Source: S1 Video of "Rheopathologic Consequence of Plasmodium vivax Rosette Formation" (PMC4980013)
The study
The authors take red blood cells from patients with vivax malaria in Northwestern Thailand, thaw them and mature the parasites in vitro to late stages. They then measure the mechanics of infected cells, including those in rosettes (an infected red cell with uninfected red cells adhering to it), using micropipettes and microfluidic channels.

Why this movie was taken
It illustrates the dual micropipette assay of adhesion within a rosette. One glass micropipette (inner or outer diameter not specified, about 2.0 µm) holds the rosette; a second applies gradually increasing suction to an uninfected cell, and the pressure is logged to calculate force. Unstained cells in PBS with 1% BSA, transmitted light, oil immersion (1000x given for the related aspiration assay), inverted microscope, colour camera. Single panel. Recording was at one frame per second according to the methods; no clock is printed, so the movie's real timing is unconfirmed. A white scale bar is drawn, but its length is not stated.

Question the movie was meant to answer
How do the cells of a rosette behave when pulled with micropipettes, and how firmly are they held together?

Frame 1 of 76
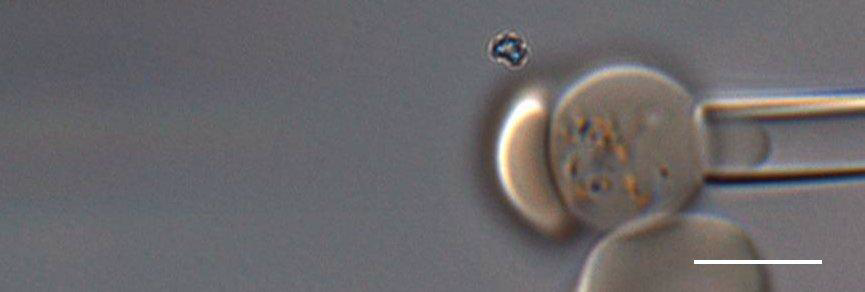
This is a small rosette: a red cell carrying a late-stage *Plasmodium vivax* parasite, with uninfected red cells stuck to its surface. The parasite digests haemoglobin and crystallises the released haem as haemozoin, and these dark and refractile grains, scattered through much of the round central cell, identify it as the infected one. The grains have not gathered into one clump, so it is probably a late trophozoite or a gametocyte rather than a fully segmented schizont, though this view cannot settle that.

The infected cell is held by suction, and a short rounded tongue of its membrane has been drawn into the pipette, showing that its membrane and spectrin skeleton still yield. On the opposite side, an uninfected cell is seen as a crescent, its inner face following the curve of its host over a broad contact. A second pigment-free cell touches from below and may be another rosette partner, but contact alone does not prove adhesion.

In other work, glycophorin C on the uninfected cell has been implicated in *P. vivax* rosetting; the bonds are not visible here. The second pipette has not appeared, so the crescent cell is not yet being pulled. The test will set bond strength against the cells' ability to stretch.

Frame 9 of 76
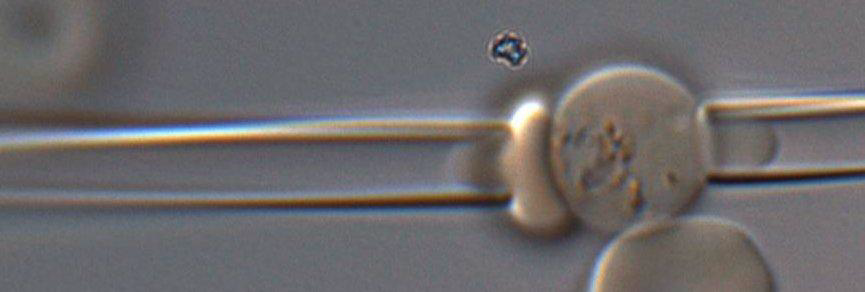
The uninfected partner is now caught and starting to deform, and the rosette bond holds. It kept its smooth crescent shape as the second pipette approached. On contact, suction drew a rounded tongue of it into the mouth, leaving the part outside thinner and pinched at the rim. Its inner face still lies against the infected cell with no visible gap, so the first response to the load is bending and shear of the uninfected cell, not separation. A normal red cell has spare membrane area over a soft spectrin network, so it can probably yield this way at low pressure.

The infected cell stays round, and its tongue in the holding pipette is essentially unchanged, so little extra strain is visible there. Its pigment grains keep rearranging, probably jostling in fluid compartments of the parasite, though focus shifts contribute. The lower cell shifts slightly against its host yet stays in contact, which leaves its adhesion uncertain.

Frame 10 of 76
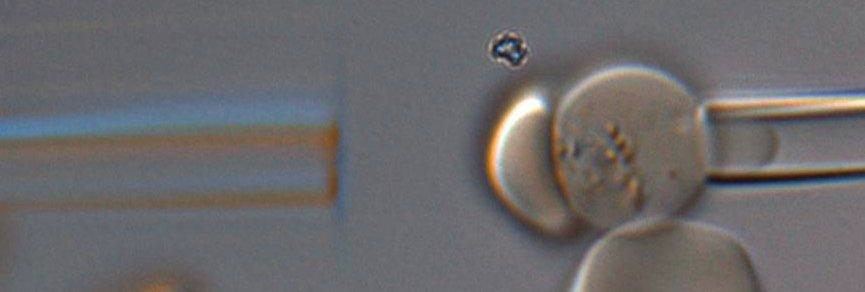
The grip on the uninfected cell has ended before the rosette bond did. The pulling pipette now stands empty and clear of the cell, while the partner remains pressed against its infected host along the same broad contact. Suction was therefore either too weak to hold the cell as the pipette retreated or was released on purpose. With the pressure unknown, this shows only that adhesion withstood whatever pull was applied.

The uninfected cell has lost its aspirated tongue and pinched rims and is a smooth crescent again, so the deformation was largely elastic. In other work, the stretched spectrin network restores a normal red cell's shape in roughly a tenth of a second, fast enough to fit between these frames, although a cut in the recording could also hide time.

The infected cell stays round with its held tongue little changed. The lower cell shifts sideways but keeps touching it, so its adhesion is still unproven.

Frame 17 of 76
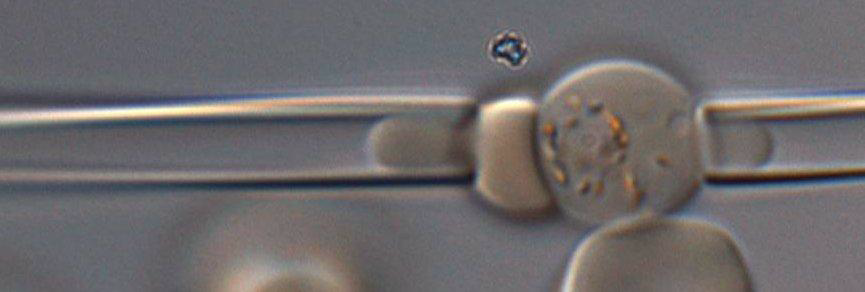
The rosette bond survives a second pull and is now caught a third time, and the uninfected cell keeps yielding instead. At the second catch, suction draws a long rounded tongue into the pipette and turns the crescent into a blunt bridge. The pipette then backs away, and within one frame the exposed part roughly doubles in length into a taper, wide at its host, while the tongue loses over a third of its length. By the next frame the grip has ended, by slip or release, and the cell is a smooth crescent still attached. The paying-out of the tongue suggests slip, and recovery from so long a stretch strengthens the case for elastic deformation. At the third catch the tongue is slightly longer, consistent with stronger suction, though the pressure is not shown.

The infected cell shares the strain: its contact side is pulled modestly toward the pipette under load and returns on release, so the junction transmits force. Its tongue in the holding pipette changes little. The contact's outer margins seem to draw in during pulling and recover afterwards, perhaps by local peeling and re-adhesion, although the broad centre remains joined.

The pigment grains now outline a rounded clearer region, probably part of the parasite, and keep jostling. They still do not settle its stage.

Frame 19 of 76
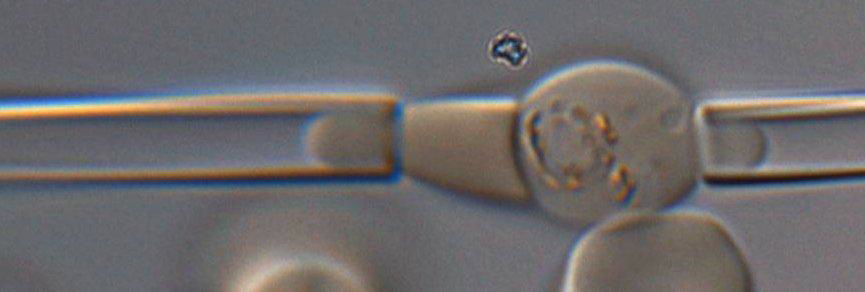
The rosette bond carries the third pull, and both cells stretch rather than part. As the pulling pipette retreats, the uninfected cell's exposed part about doubles in length, again becoming a tapered bridge, wide at its host and narrow at the pipette mouth. The bridge is shorter than the one in the previous catch, but the infected cell is drawn further out, so more of the pull is probably reaching it. The aspirated tongue shortens by less than a fifth, a firmer grip than last time, and the cell is probably feeding membrane and haemoglobin-rich cytosol back out of the pipette. That fits a nearly fixed membrane area being redistributed by shear, and suggests the grip may again slip before the bond fails.

The infected cell's contact side is drawn toward the pipette, making it slightly oval, while its tongue in the holding pipette retreats a little. Force therefore passes through the whole chain. The contact narrows slightly at its margins, with no visible gap or membrane tether.

Some pigment now follows an arc beside the contact, perhaps because the stretched host shifts the parasite's edge, although focus also changes. The lower cell barely moves, leaving its adhesion unresolved.

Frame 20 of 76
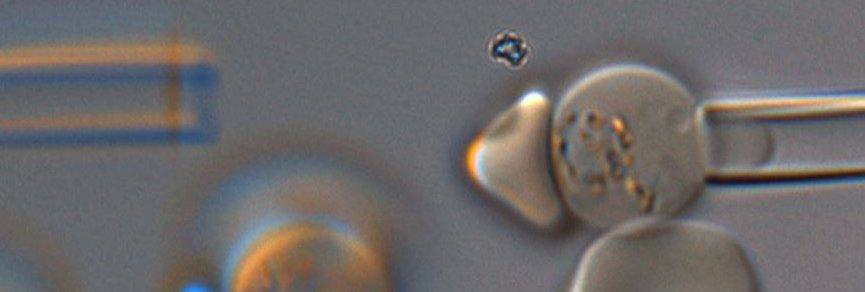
The grip has failed again before the rosette bond, as the shortening tongue suggested it might. The uninfected cell has slipped or been let go, and the pulling pipette stands empty well away from it. The cell has recoiled to less than the stretched bridge's length and still faces its host along a broad, curved contact. Its upper tip may stand slightly off the host, so some peeling at the margin is possible.

This time the shape is not a smooth crescent: the cell is roughly triangular, with a blunt point where it was held and a shallow dent in one flank. It is probably caught partway through its recoil, because the point blurs toward the host within this single exposure while the attached base stays sharp. In other work, red cells held deformed for seconds recover with a time constant of about 0.1 s (PMC5324053), so a view taken just after release could catch this. The dent is probably spare membrane buckling briefly as the cell shortens over a base fixed by adhesion.

The infected cell is round again and its held tongue has lengthened slightly, so its own stretch was largely elastic. The pull has not visibly separated the pair.

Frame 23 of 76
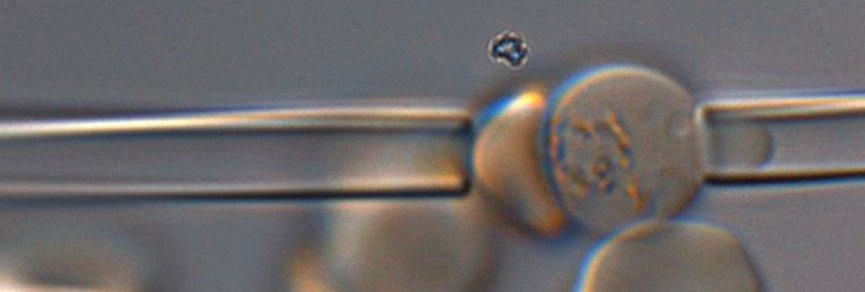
The uninfected cell finishes its recovery while still bound to its host. The triangular outline and flank dent are gone by the next frame, leaving a nearly smooth crescent that persists while the pipette is away. The earlier distortion was therefore temporary, as expected for a cell caught partway through viscoelastic recoil, although an unmarked cut could hide how long recovery took. The cell's base remains broadly against the infected cell, so the larger stretch did not visibly weaken their attachment.

The pipette is now back at the cell's outer face, which bulges into a blunt nose toward the mouth. Gentle suction probably causes this, but no clear tongue has entered, so contact or a changed focal plane could contribute. The infected cell stays round, with its held tongue unchanged, and shows no new strain.

Nearby, another pigmented cell drifts past with a crescent-shaped cell alongside, probably a second rosette; its adhesion is not tested here.

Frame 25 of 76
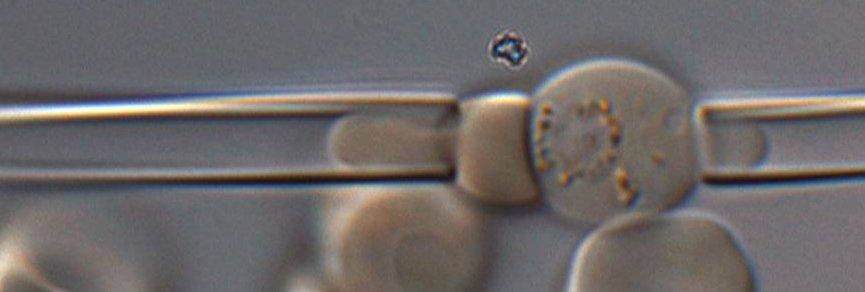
The uninfected cell is captured a fourth time, and more firmly, while the rosette bond keeps holding. The blunt nose at the pipette mouth has become a tongue about two pipette bores long, filled with haemoglobin-rich cytosol, and the part left outside is now a short block. As the pipette backs away slightly, the exposed part lengthens a little but the tongue does not shorten. During the earlier stretch the tongue was paying out, so suction is probably stronger now, though this pull is still small.

The crescent's tips have drawn inward, narrowing the contact. Membrane recruited into the tongue, with some peeling at the margins, could explain this; no gap is visible across the remaining face. The infected cell's contact side moves modestly toward the pipette and its held tongue retreats slightly, so the junction is again passing load.

The pigment now forms a clearer ring beside the contact, probably around the parasite or a compartment within it, though sharper focus contributes. The lower cell shifts slightly with its host, which hints at adhesion but does not prove it.

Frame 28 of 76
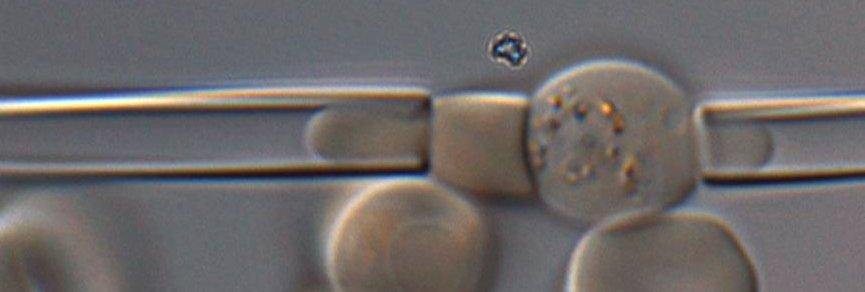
The rosette bond is taking a renewed pull, and the uninfected cell again does most of the yielding. At first the cell sits nearly steady in the pipette, its tongue creeping in only slightly. The pipette then backs away, and within one frame the exposed part lengthens by about a third into a straight-sided block, thinning a little across. Its tongue gives back only a little, so the grip is still holding. The cell is probably shearing its spectrin network at nearly constant area and volume, drawing on membrane and cytosol from both the tongue and the crescent's flanks.

The infected cell's contact side moves slightly toward the pull, so the junction bears load, but the cell stays nearly round. Its held tongue does not retreat and may even be a little longer, perhaps because holding suction rose. The lower margin of the contact has drawn in slightly, through thinning or limited peeling, but no gap opens across the face. The pigment grains keep shifting around the clearer region without a clear link to the load.

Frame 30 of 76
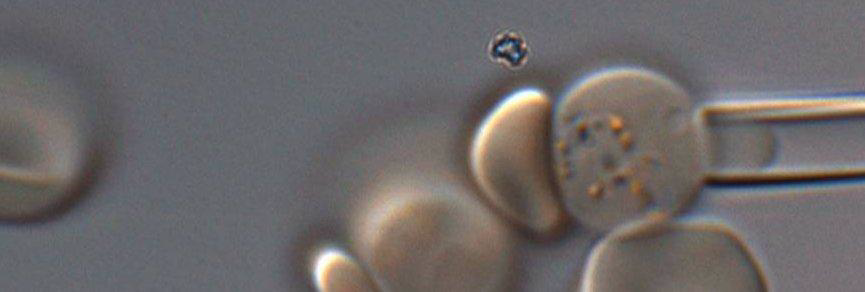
The grip ends a fourth time before the rosette bond visibly fails. First the retreating pipette stretches the uninfected cell's exposed part by roughly a quarter, while its tongue shortens and the host's contact side follows slightly. The cell is paying membrane and cytosol out of the pipette as the junction carries load. One frame later the pipette has left the field and the cell is a plump crescent again, its inner face still along its host. Slip or deliberate release are both possible, and the shifted neighbouring cells suggest flow or unrecorded time.

The uninfected cell has not quite finished recovering: its crescent is about a third thicker than when it last rested free, so either part of the recoil is slow after this longer hold or the cell has turned slightly. The infected cell, by contrast, is back to the outline it had in earlier rests, with the same mildly flattened face beside its partner, so its stretch has fully reversed. A dark seam separates the two outlines and the crescent's upper tip may stand off, so marginal peeling is possible, though edge shading could produce the seam. The lower cell shifts the same way as its host, again hinting at adhesion.

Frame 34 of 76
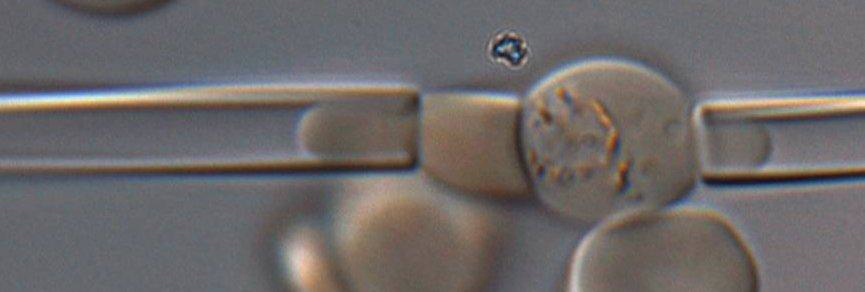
The uninfected cell is caught a fifth time and stretched again, and the rosette bond still holds. While free, it relaxed over about two frames from a plump to a thinner crescent, by slow recovery or a slight turn. Its host kept its resting outline meanwhile.

Renewed suction then drew in a tongue nearly two bores long. As the pipette backed away, the exposed part lengthened by over half within one frame, while the tongue shortened only slightly. The flanks and crescent tips therefore probably supplied most of the extension, by shear of the spectrin network at nearly constant area. The grip is holding better than in the earlier stretch that ended in slip.

The infected cell is pulled into a slight oval and its held tongue retreats a little, so force crosses the dark seam, which cannot be a complete separation. The contact has narrowed, through tip recruitment or marginal peeling. The lower cell follows its host, but a nearby unattached cell also shifts, so flow could contribute.

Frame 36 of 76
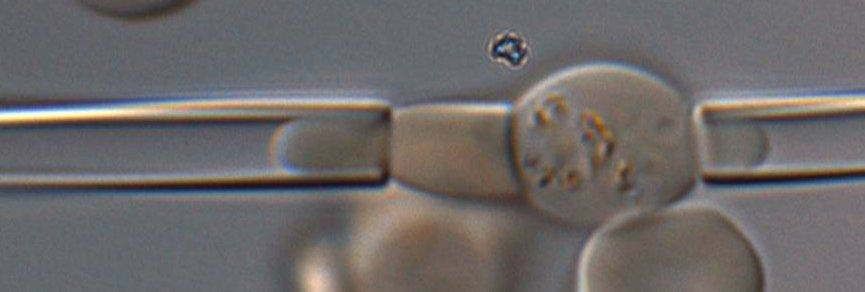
The rosette bond is still holding under the greatest load of this catch, and the host is now taking a larger share of the strain. As the pipette retreats, the uninfected cell's exposed part lengthens by nearly a fifth and its tongue gives back a little. The pipette then almost stops, yet the tongue regains most of that length without the exposed part shortening. Suction was probably raised, so the cell is supplying membrane and cytosol from its flanks and contact edges while the grip tightens rather than slips; slight creep could add to this.

The infected cell's contact side keeps moving toward the pull, making it more oval, while its held tongue barely changes. The contact narrows slightly but shows no gap or tether.

The lower cell moves against the pull, in the same direction as nearby unattached cells. Flow or chamber drift explains this well, weakening my earlier hints of its adhesion. The pigment ring breaks into loose clusters, by jostling or a focus change.

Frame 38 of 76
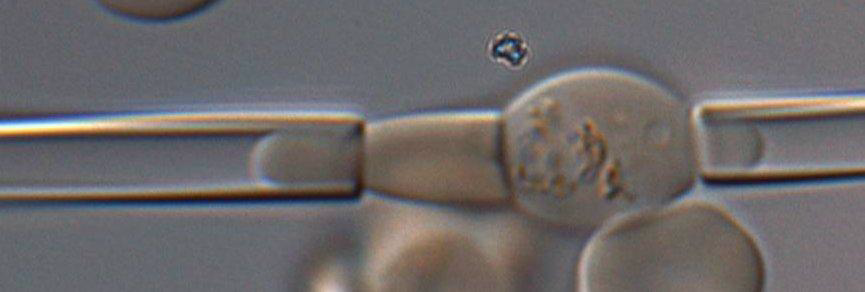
The rosette bond withstands a further pull, and both cells lengthen together once the pipette really moves. At first the pipette barely retreats and its tip is defocused; the uninfected cell lengthens by only a few per cent, and its host's contact side stays put. The pipette then backs away further in one step: the uninfected cell lengthens by nearly a tenth and gives back a little of its tongue, and its host is drawn out by about 5% along the pulling axis. The host's tongue in the holding pipette shortens too, so it is probably paying out membrane and cytosol from its far side.

The junction is therefore passing force through the whole chain, with the softer or freer uninfected cell still taking the larger strain. The contact narrows by only a few per cent, with no gap or tether, so there is no clear sign of new peeling. With its tongue shorter, slip remains possible.

Much of the pigment moves toward the pull with the contact side, suggesting that the parasite is carried along as its host deforms. The lower cell barely moves although a neighbouring cell drifts the other way, which hints at adhesion without proving it.

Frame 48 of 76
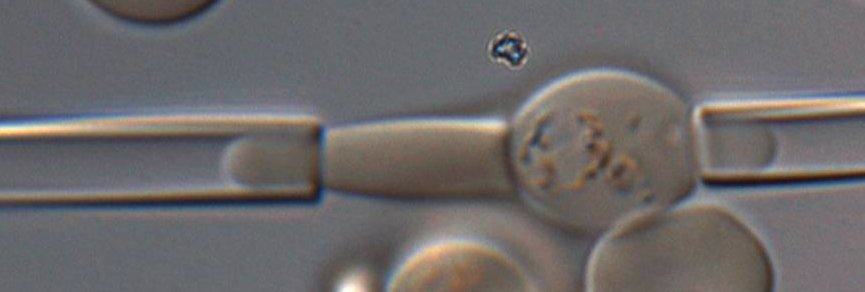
The rosette bond still holds, but the strain has moved back from the host to its uninfected partner. While the pulling pipette was nearly still, the infected cell's contact side recoiled toward the holding pipette, its oval rounded up and its held tongue lengthened. The holding suction was probably raised, reeling the host in and stretching the partner from its other end. Marginal peeling could also have eased the load, since the contact is now about a fifth narrower, though without a visible gap or tether.

The partner's tongue then lengthened slightly, probably under stronger suction, before a quick retreat of the pipette stretched the exposed part further and drew some tongue back out. That part is now about a third longer and noticeably thinner, as expected for shear at nearly constant area, while the host is scarcely drawn out.

The lower cell partly follows its host both ways, hinting at adhesion, though flow remains possible.

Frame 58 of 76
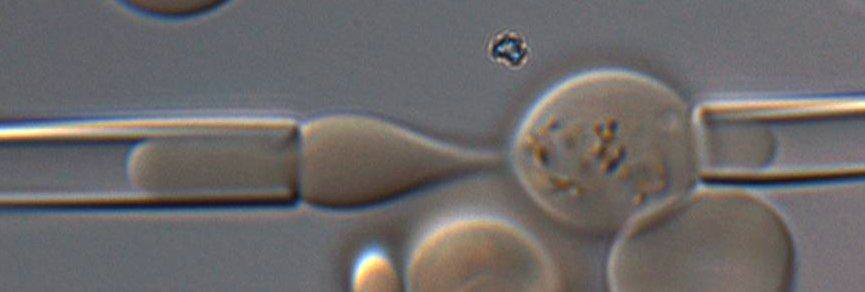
The rosette bond is now failing by peeling from its edges inward, after outlasting every earlier pull. The uninfected cell's tongue lengthens steadily, by about three quarters, and keeps growing after the pipette almost stops, so suction is probably rising. Meanwhile its broad foot on the host shrinks, faster toward the end, to a thin neck less than a quarter as wide. Bonds at the margin probably carry the highest stress and release in turn, freeing membrane and cytosol to flow toward the pipette.

The infected cell is first drawn into a longer oval, so the junction is still loaded, then shortens by nearly a tenth over the last few frames as the neck thins. The narrowing link evidently transmits less force, with the partner's rounded bulb now braced against the pipette rim. Yet the host remains oval, and the neck keeps a persistent taper that should recoil quickly if freed, so a last attachment probably still holds, although the neck fades at the host's edge.

The lower cell shifts with unattached neighbours, consistent with drift.

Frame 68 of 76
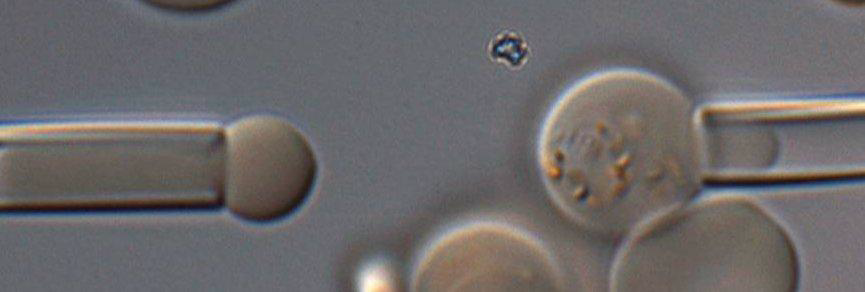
The rosette bond has broken: after yielding repeatedly without letting go, the uninfected cell is now fully detached. The next recorded view shows a wide gap, with the cell already recoiled into a bulb at the pipette mouth. The pipette has also jumped back by about 40% of the host's diameter, so this quick final pull may have broken the link, but the break itself was not captured. The infected cell's former contact side springs back at the same time, shortening the cell by about 14% into a near circle, so the thin neck was still attached and carrying load. The face that lay flattened against its partner even at rest is now evenly rounded, so adhesion had been pressing the two cells together along that contact.

The uninfected cell's blunt tip, probably the remnant of the neck, smooths out over the next frames. Its tongue jumps by about a quarter at release, then creeps further as the bulb shrinks slightly. Suction probably draws in membrane and cytosol freed from the neck until little spare area remains.

Both cells keep their contents, and no tether is visible, so adhesion probably failed rather than either membrane tearing, though a small patch could have transferred. The lower cell stays beside its host, its adhesion still untested.

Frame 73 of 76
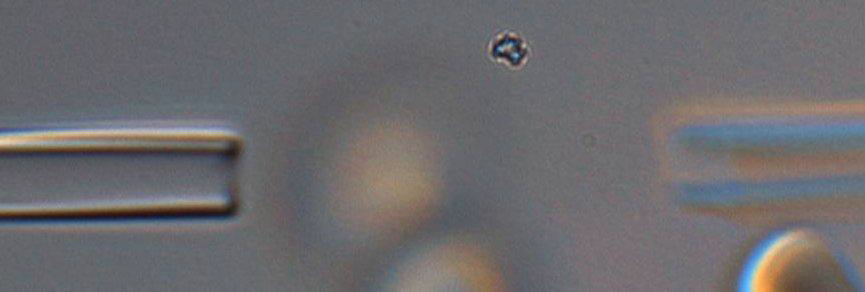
Both cells are now released, and the paired assay is over. After one further steady view, the uninfected cell leaves the pulling pipette, probably expelled by reversed pressure. It travels toward its former host as a blunt, blurred body and then lies beside it at another depth. The unattached neighbour below is also displaced, consistent with a jet of fluid. Although the detached cell's blurred outline briefly overlaps the host's edge, their different depths mean that this is not evidence of contact, and there is no sign of re-adhesion.

The infected cell then loses its tongue from the holding pipette while its outer face stays smooth and round, so that long-held deformation was probably largely elastic too. Its pigment is still inside, with no visible sign of lysis.

By the end it has left its position and the holding pipette is defocused; the remaining blurred cells cannot be identified confidently. The lower cell stayed beside its host through the ejection, but its adhesion remains unproven.

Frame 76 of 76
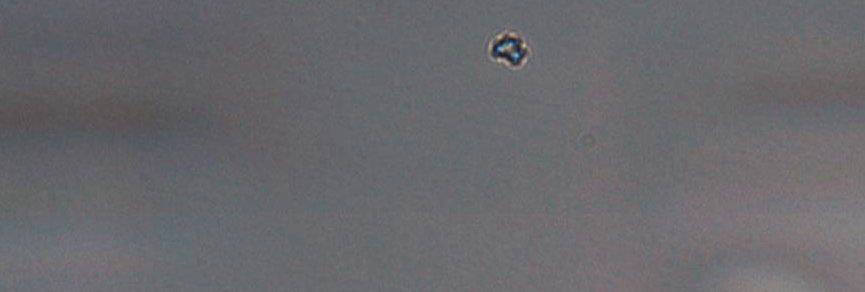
No further cell behaviour can be read here: the focal plane moves away from the cells, leaving only faint blurs, so their disappearance is not lysis or renewed rosetting. The holding pipette comes briefly into focus with an empty bore, confirming that the infected cell was released and left no visible membrane in its mouth. The small grainy body that stays sharp and fixed through the focus change is probably dirt in the optics, not haemozoin freed from a burst cell.

Taken together, this one pair shows a junction strong enough to stretch both cells repeatedly, and an uninfected partner that yielded and recovered several times before the contact peeled to a neck and parted. Repeated loading may have weakened the bond before it failed. Without the logged pressures, the movie gives no force. In a capillary, such a rosette would probably deform considerably before shedding a cell, but that is not tested here.

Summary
An uninfected red cell adheres to a red cell carrying a pigmented late-stage *Plasmodium vivax* parasite. Their junction passes force between two soft bodies, whose membranes and spectrin skeletons yield before the bond does. Times assume one frame per second and are nominal, because there is no clock and cuts are possible.

The partner rests as a crescent on its host (frame 1, 0 s). Four catches end with the partner slipping or being let go (frames 10, 15, 20 and 30; about 9, 14, 19 and 29 s), and it recoils still attached each time. It twice stretches into a tapered bridge (frames 14 and 19; 13 and 18 s), and its host sometimes becomes oval.

During the fifth catch, from about frame 33 (32 s), strain shifts between the cells. By frame 48 (47 s) the partner is long and thin. By frame 58 (57 s) its broad contact has peeled to a neck. In the next recorded view (frame 59, 58 s) the pipette has jumped back and the cells are apart, the final instant uncaptured, and the host springs round. Both cells are released by frame 73 (72 s). By frame 76 (75 s) focus has left the cells.

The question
The movie answers this partly. It clearly shows how the cells behave: the uninfected partner lengthens greatly and recovers, while the infected cell deforms less and also springs back (frames 14, 15, 19, 30 and 48). The bond outlasts four catches and a long fifth pull, then narrows from its edges and parts without visible lysis (frames 58 and 59).

Firmness is shown only relative to cell deformability: adhesion is strong enough to stretch both cells. No pressure is displayed, so the movie gives no force. A later paper, citing this study, describes the adhesive force in *P. vivax* rosettes as comparable to that in *P. falciparum* (PMC7541459), which this movie cannot test. Some releases may have been deliberate, and this is one pair. The lower cell was never pulled, so its adhesion is unknown.

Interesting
First, the contact shrinks to a narrow neck that still carries load, since the host recoils when it parts. Adhesion molecules may release from the margin inward, or slide and concentrate in the remaining patch. I am fairly sure of the narrowing but unsure of the mechanism. Fast imaging with labelled glycophorin C, alongside logged pressure, could distinguish these.

Second, the bond fails only after repeated loading and a long final pull that ends with a quick retreat of the pipette. It may fatigue, or the last load may simply have been greater or faster. I cannot tell which. Comparing single pulls with repeated pulls at matched force and loading rate would test this.

Third, much of the pigment moves with the host's contact side around frame 38, suggesting that the parasite is carried along during deformation and could affect the host's stiffness. My confidence is low, because grains also jostle and focus varies. Confocal imaging of labelled parasite and host membranes during stretching, compared across parasite stages, could test it.

